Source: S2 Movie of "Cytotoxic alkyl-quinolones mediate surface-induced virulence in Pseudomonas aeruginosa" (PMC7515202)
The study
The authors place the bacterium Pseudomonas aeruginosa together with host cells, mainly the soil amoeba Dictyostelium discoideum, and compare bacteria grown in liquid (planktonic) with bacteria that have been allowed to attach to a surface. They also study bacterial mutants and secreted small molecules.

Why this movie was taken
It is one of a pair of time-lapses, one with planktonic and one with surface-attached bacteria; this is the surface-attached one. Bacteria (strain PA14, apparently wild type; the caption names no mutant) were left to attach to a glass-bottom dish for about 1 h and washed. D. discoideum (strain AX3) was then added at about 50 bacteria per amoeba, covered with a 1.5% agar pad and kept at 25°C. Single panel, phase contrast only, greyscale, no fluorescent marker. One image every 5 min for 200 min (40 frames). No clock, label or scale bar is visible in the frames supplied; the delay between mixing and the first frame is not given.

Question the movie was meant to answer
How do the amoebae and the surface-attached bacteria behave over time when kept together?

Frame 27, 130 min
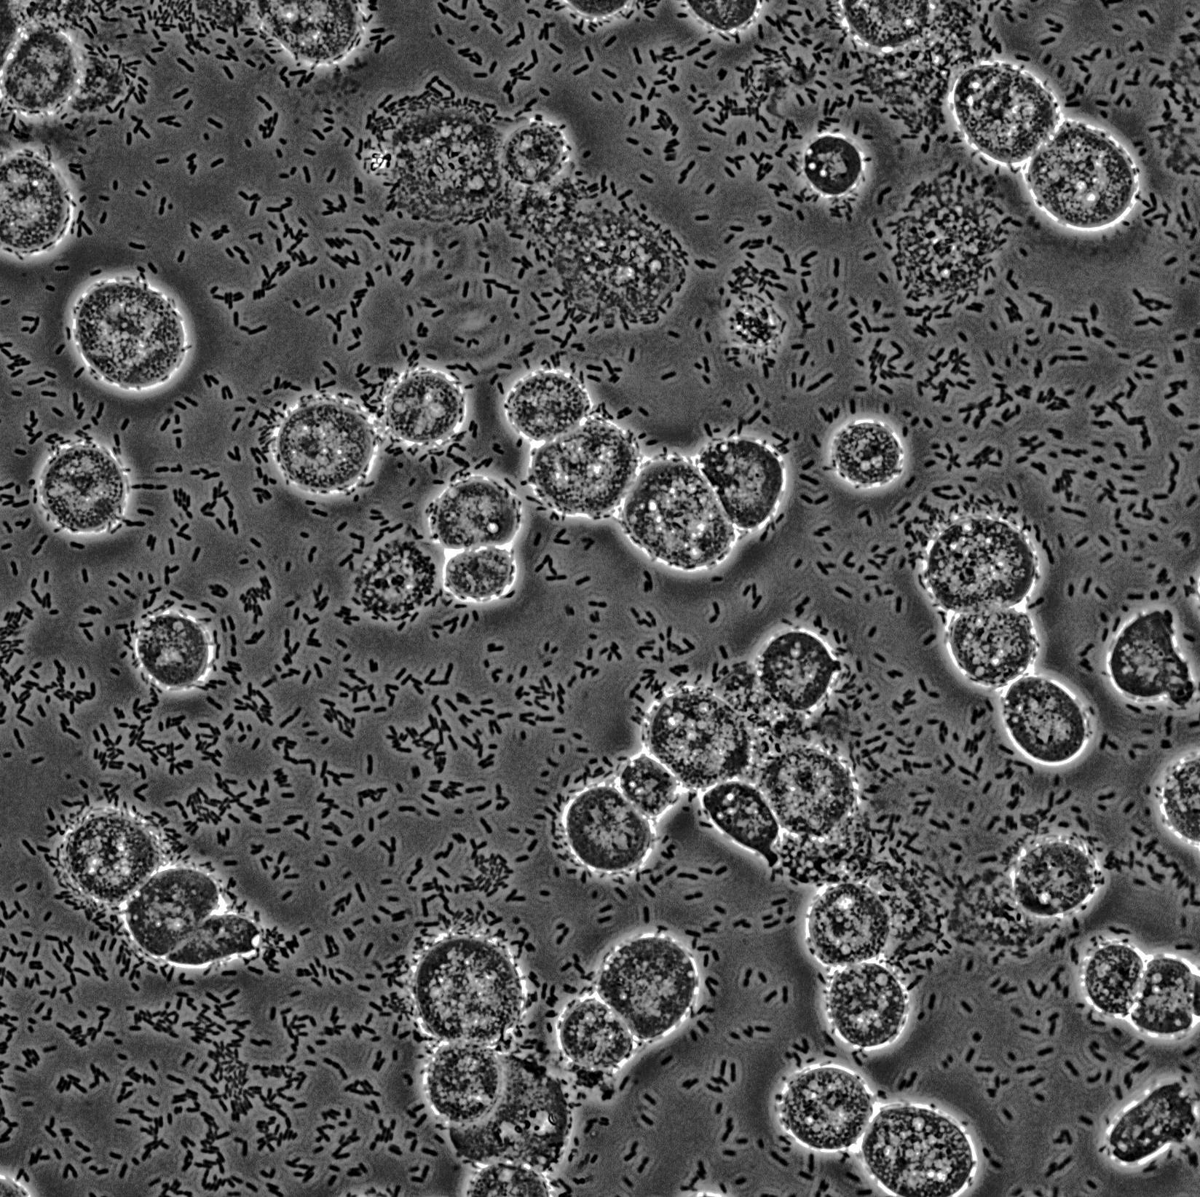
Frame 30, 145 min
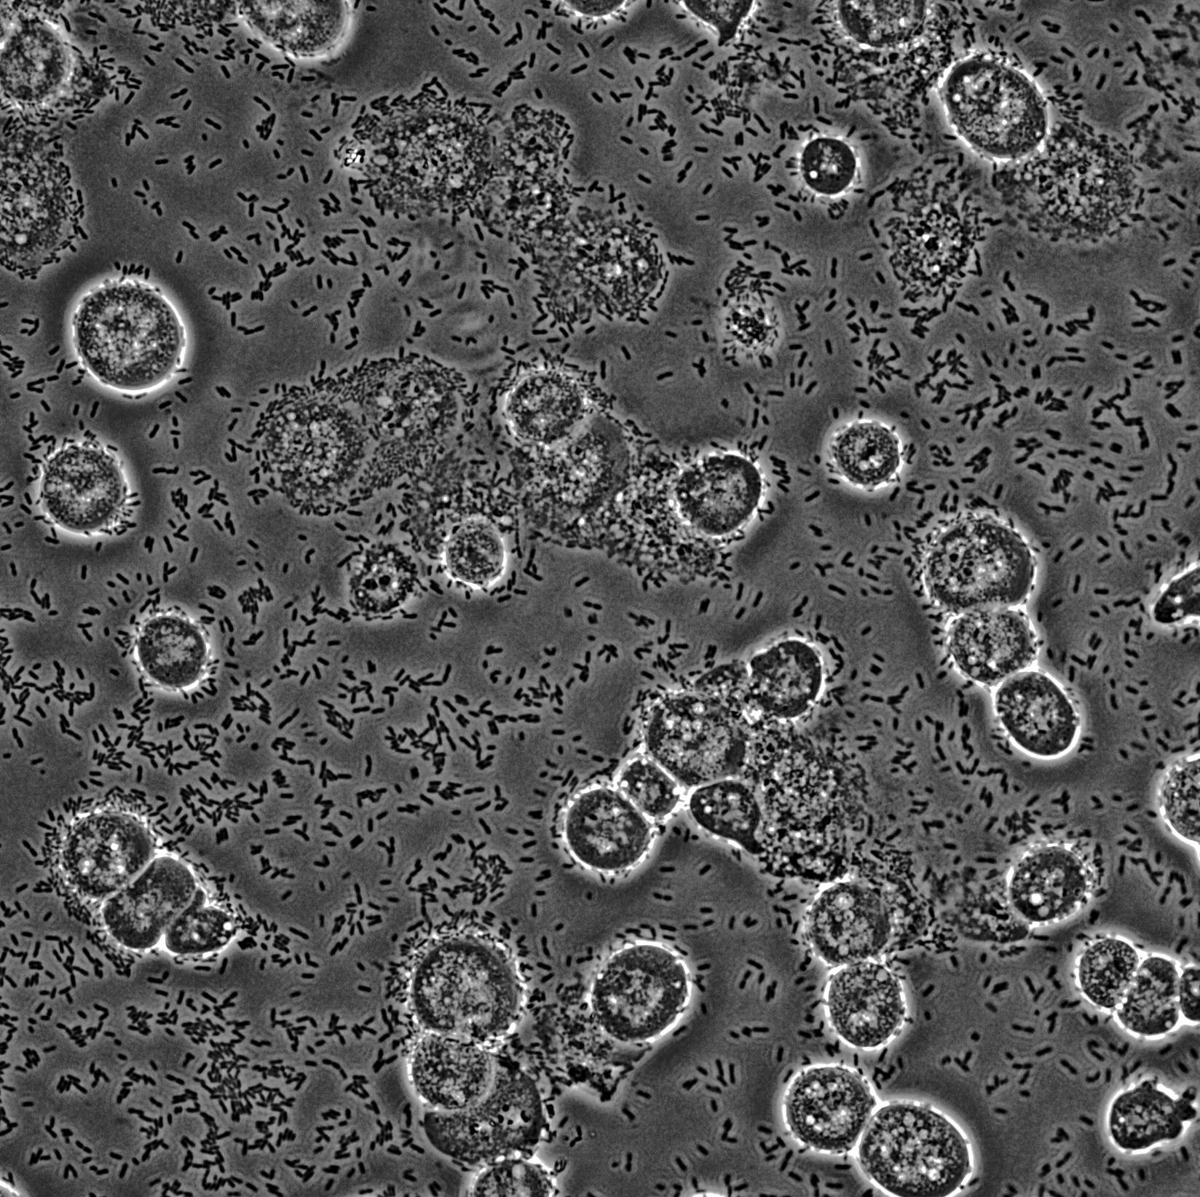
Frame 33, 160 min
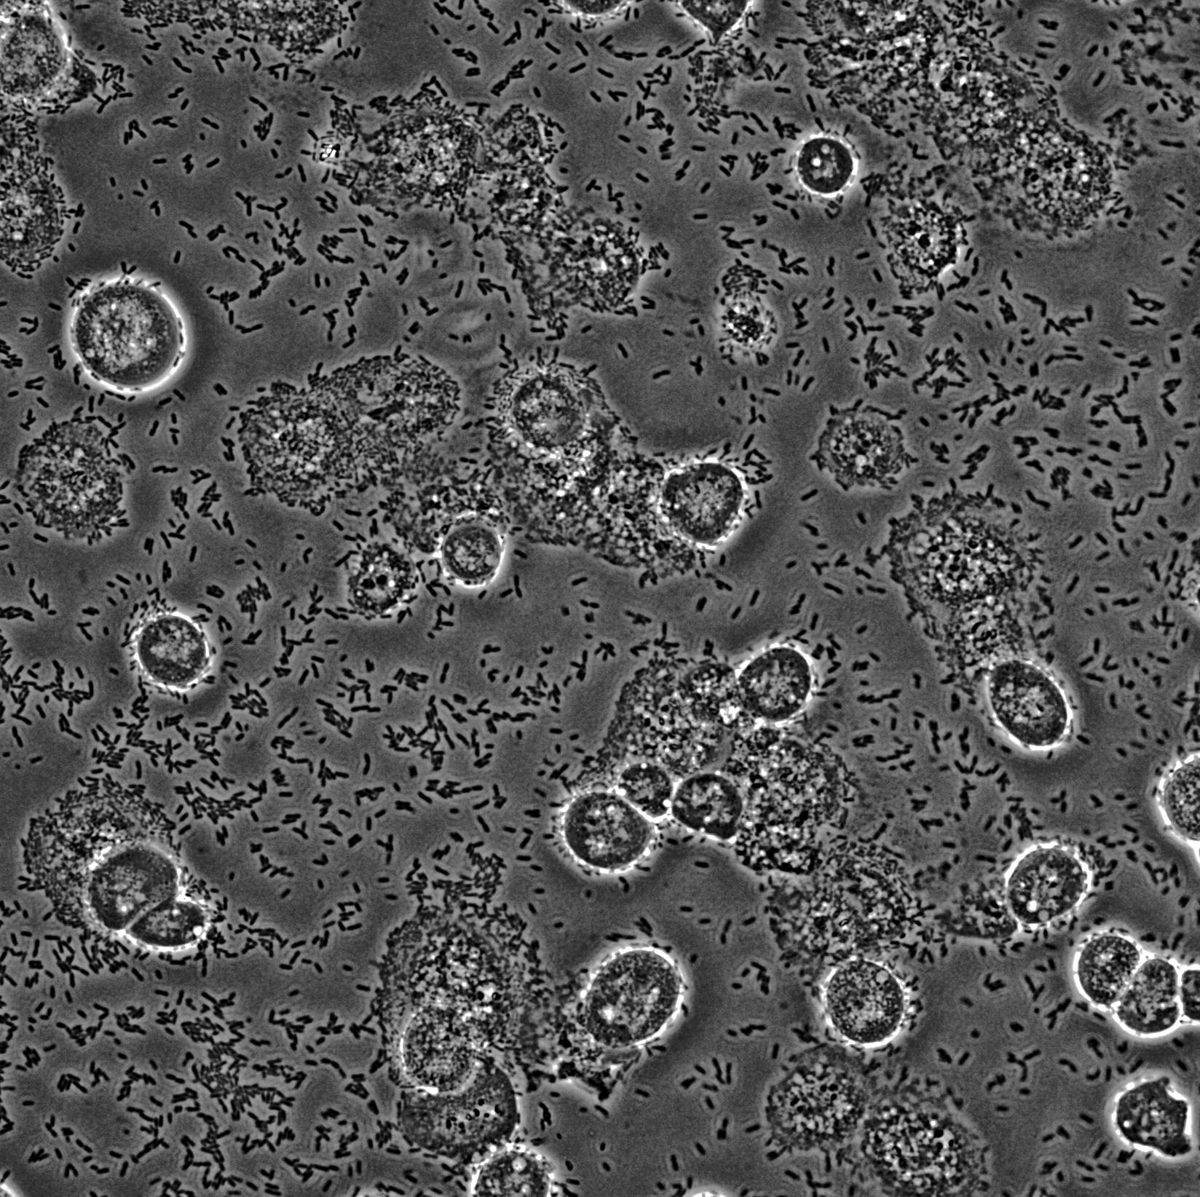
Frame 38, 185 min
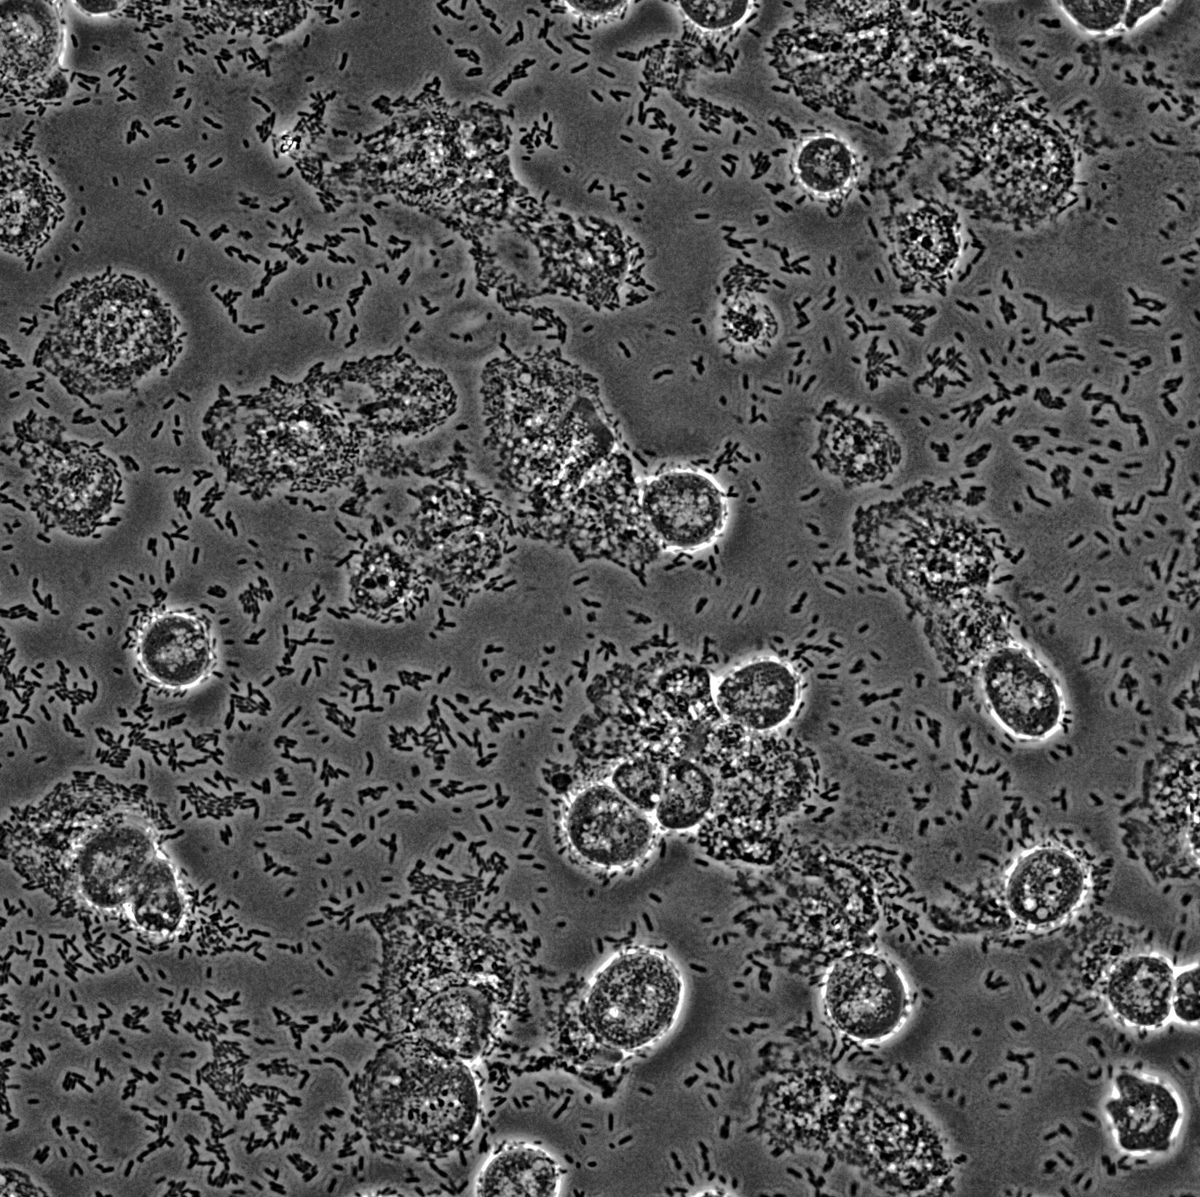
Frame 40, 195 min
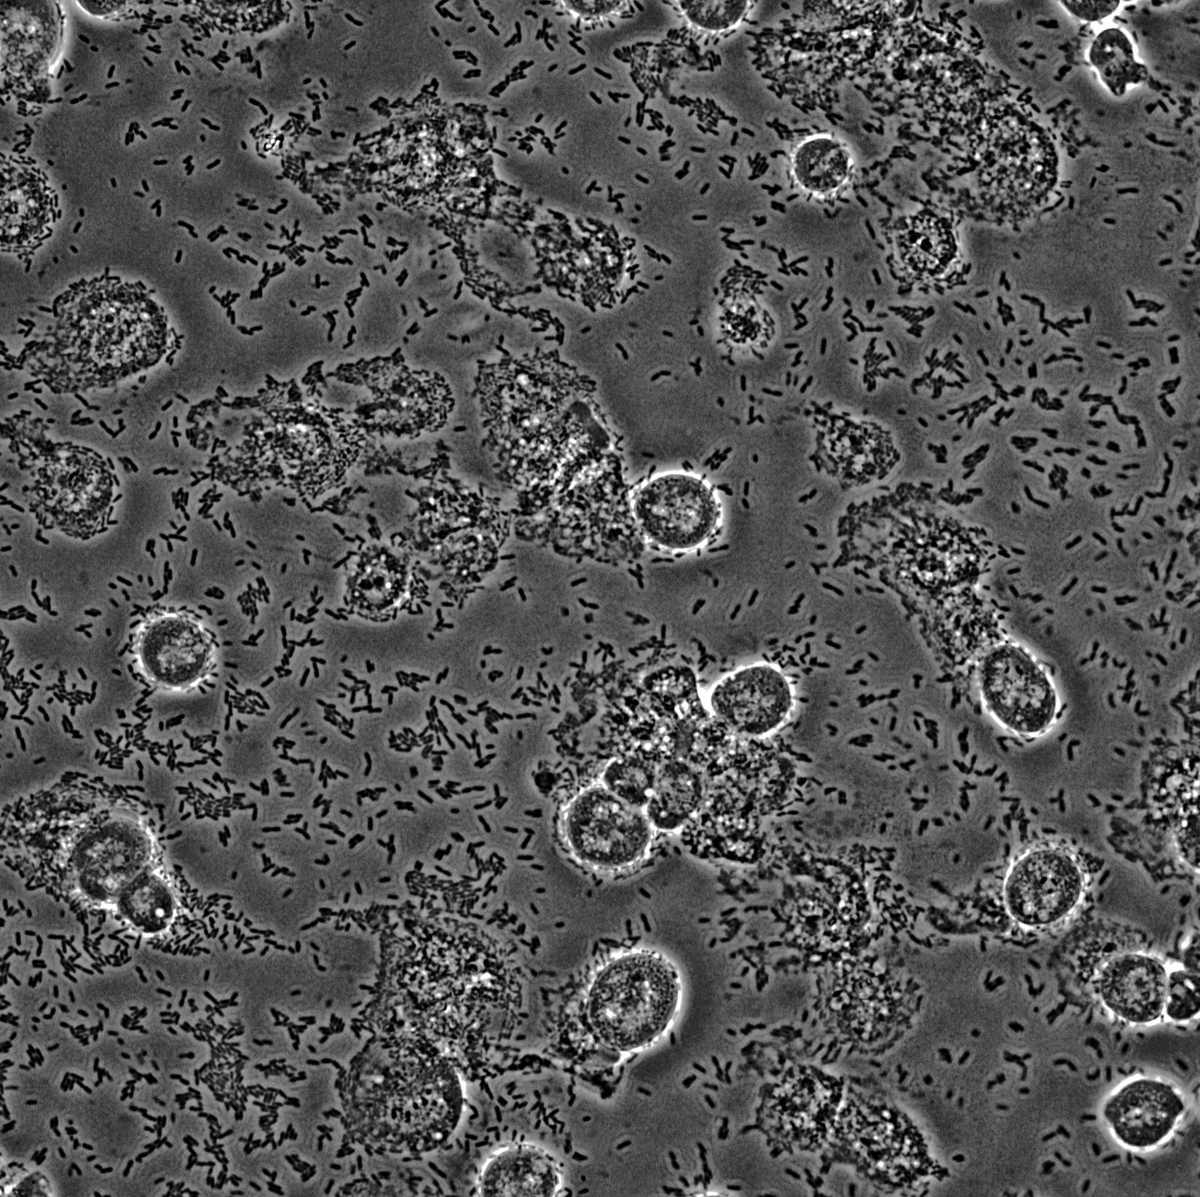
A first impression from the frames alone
Ghosts creep and deform after lysis, and attached survivors shift with them. Seen: between 150 and 195 min the two chain ghosts shift sideways and become narrower and ragged. The round, otherwise still survivor at the end of the chain moves the same way by less than a body length, and the upper survivor of the central cluster moves toward its ghosts. The isolated round cell nearby hardly moves, so stage drift alone is unlikely. Inference: a contracting cytoskeletal remnant, rods pulling with type IV pili, or slow shear under the agar acting on loosened bodies could each do this. A dead cell that still transmits force is not explained by simple lysis.

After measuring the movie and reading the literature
Sliding layer, probably agar, drags dead amoebae sideways
Clumped dead amoebae move together in one direction, at no more than the speed of a speck that was already gliding past intact cells, so a slowly sliding layer (probably the agar lid) is dragging them; slight narrowing of the dead cells and the off-line shifts of attached survivors are left unexplained.

What cannot be decided comes first. The sliding layer was never imaged, only one field shows it, and no inhibitor, pilus mutant or pad-free sample exists. The movie can say what moves and which way; it cannot show what generates small local forces.

The reader's observation is real. With frames aligned on glass-attached rods, which stay within about a pixel, all 16 regions measured in joined ghosts travelled 9.5-47.6 px in 30 min. Five of eight intact cells touching ghosts or debris moved more than 20 px in 50 min, one by a weak track; two of two isolated intact cells moved 4 px or less.

For joined ghosts, the net travel is best explained by drag. All 16 regions moved along one line, left and slightly up, with at most 2.2 px across it, and none had a leading part that moved backward, as contraction alone would require. Of 4,814 moving tile steps, 81% lay within 15 degrees of that line. Ghost speeds reach, but rarely pass, the speed of a bright speck that glides beside intact cells and continues unchanged as they lyse. Patches with the speck's motion are at chance in six of six sampled intervals before frame 15, then number 97-146 in four of four before obvious joined ghosts. Something was already sliding when the cells were intact. The agar lid is the simplest candidate, by inference.

Three measurements do not fit pure drag. Five of six isolated ghosts hardly travelled. Six of six isolated ghosts and 11 of 16 joined regions narrowed across the slide, three isolated ones by about 9%; a synthetic 8% contraction was recovered as 7-9%, so the method can see this. Four of five moving survivors ran 32-43 degrees off the slide, by eye towards their ghosts, and the chain-end one began before its neighbours lysed. Passive collapse and cell-to-cell adhesion could account for these, and so could slight contraction; they are untested.

The reader listed shear under agar among three options, so the interpretation is partly supported. Active force from dead cells is neither needed for the travel nor excluded as a small addition.

S1 has no ghosts in the frames viewed and no common slide in the intervals sampled, so it tests nothing about ghosts. The paper reports only motility loss and lysis; the figures opened do not follow dead amoebae. PMC3073907, the nearest paper opened, notes pad drying and Z movement, not sliding. The value is mainly a warning about late displacements in this movie.

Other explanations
Contracting or collapsing remnant as the main cause of ghost travel: about 0.02. Against: 16 of 16 joined regions translate one way, with no retreating leading third. As a smaller addition: about 0.3. For: across-slide narrowing in 11 of 16 joined and 6 of 6 isolated ghosts. Passive flattening, loss of contents or rods entering the ghost would also give this; not separated.

Rods pulling with pili: about 0.01 for the common translation; glass-attached rods stay within about 1 px and no reason for one direction. Local pulling is untested without a mutant.

Stage drift: below 0.01, removed by registration; 2 of 2 isolated intact cells stay within 4 px.

Liquid film flow under a still pad: about 0.05. It gives one direction; the speed ceiling and slab-like motion fit a solid surface better, but the two were not separated.

Survivors moving by themselves: about 0.2, higher for the chain-end cell. Survivors pulled by attached ghosts, whose own motion is mostly drag: about 0.6. Neither is tested.

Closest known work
Nearest opened paper: PMC3073907 (keyword passages). Same: cells on a cover slip beneath an agar pad; notes pad drying and Z movement. Differs: the passages read report no lateral pad slide or dead-cell drag. Left as new: only a description of this artefact in this movie; no new biology is claimed.

PMC7515202 (source, opened): same movie; reports motility loss and lysis, not ghost motion.
PMC7156592 (opened by keyword): agar overlay flattens Dictyostelium from 7-9 to about 2 um, so the overlay presses on cells; no sliding in the passages read.

Abstract openings only, not opened: PMC10853819 (pad flatness), PMC7576353 and PMC11355451 (drift in time-lapse), PMC11592243 (shear and adhesion of live Dictyostelium). One search for contracting ghosts gave no match; that is not proof of absence.

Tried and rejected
Withdrawn: my earlier wording that almost everything moving goes at one speed, and that isolated ghosts simply argue against contraction. Speeds range up to a ceiling, and isolated ghosts do narrow.

Global correlation mixed the layers, so I refitted on tiles. The first field map was a guide only. The speck track from frame 8 is unreliable at frames 12-17 (several correlations 0.39-0.56, with a jump forward and back at 16-17); onset rests on the tile count. That count also holds results against a simple history: before frame 15 there is an excess of tiles moving the opposite way (18-90 per interval at 180-210 degrees) which the speck did not follow; and at frame 15 the 30-degree control is high (64 against 97). After frame 23 ghosts contribute to the count, so later rises do not independently show pad motion.

Survivor speed-up is only an average before and after frame 30: 3 of 3 rose in x (chain end 0.91 to 1.52, upper central 1.53 to 4.20, cell at (710,500) 2.74 to 4.93 px/frame), without a lysis-timing test. Other failed or rejected tracks: (870,1010), correlation 0.18; (1170,1115), 0.36 and short; edge pair at (1120,1035), marker fell between cells; a large still ghost at (120,330) was intact until about frame 33, correlation 0.19 after lysis.

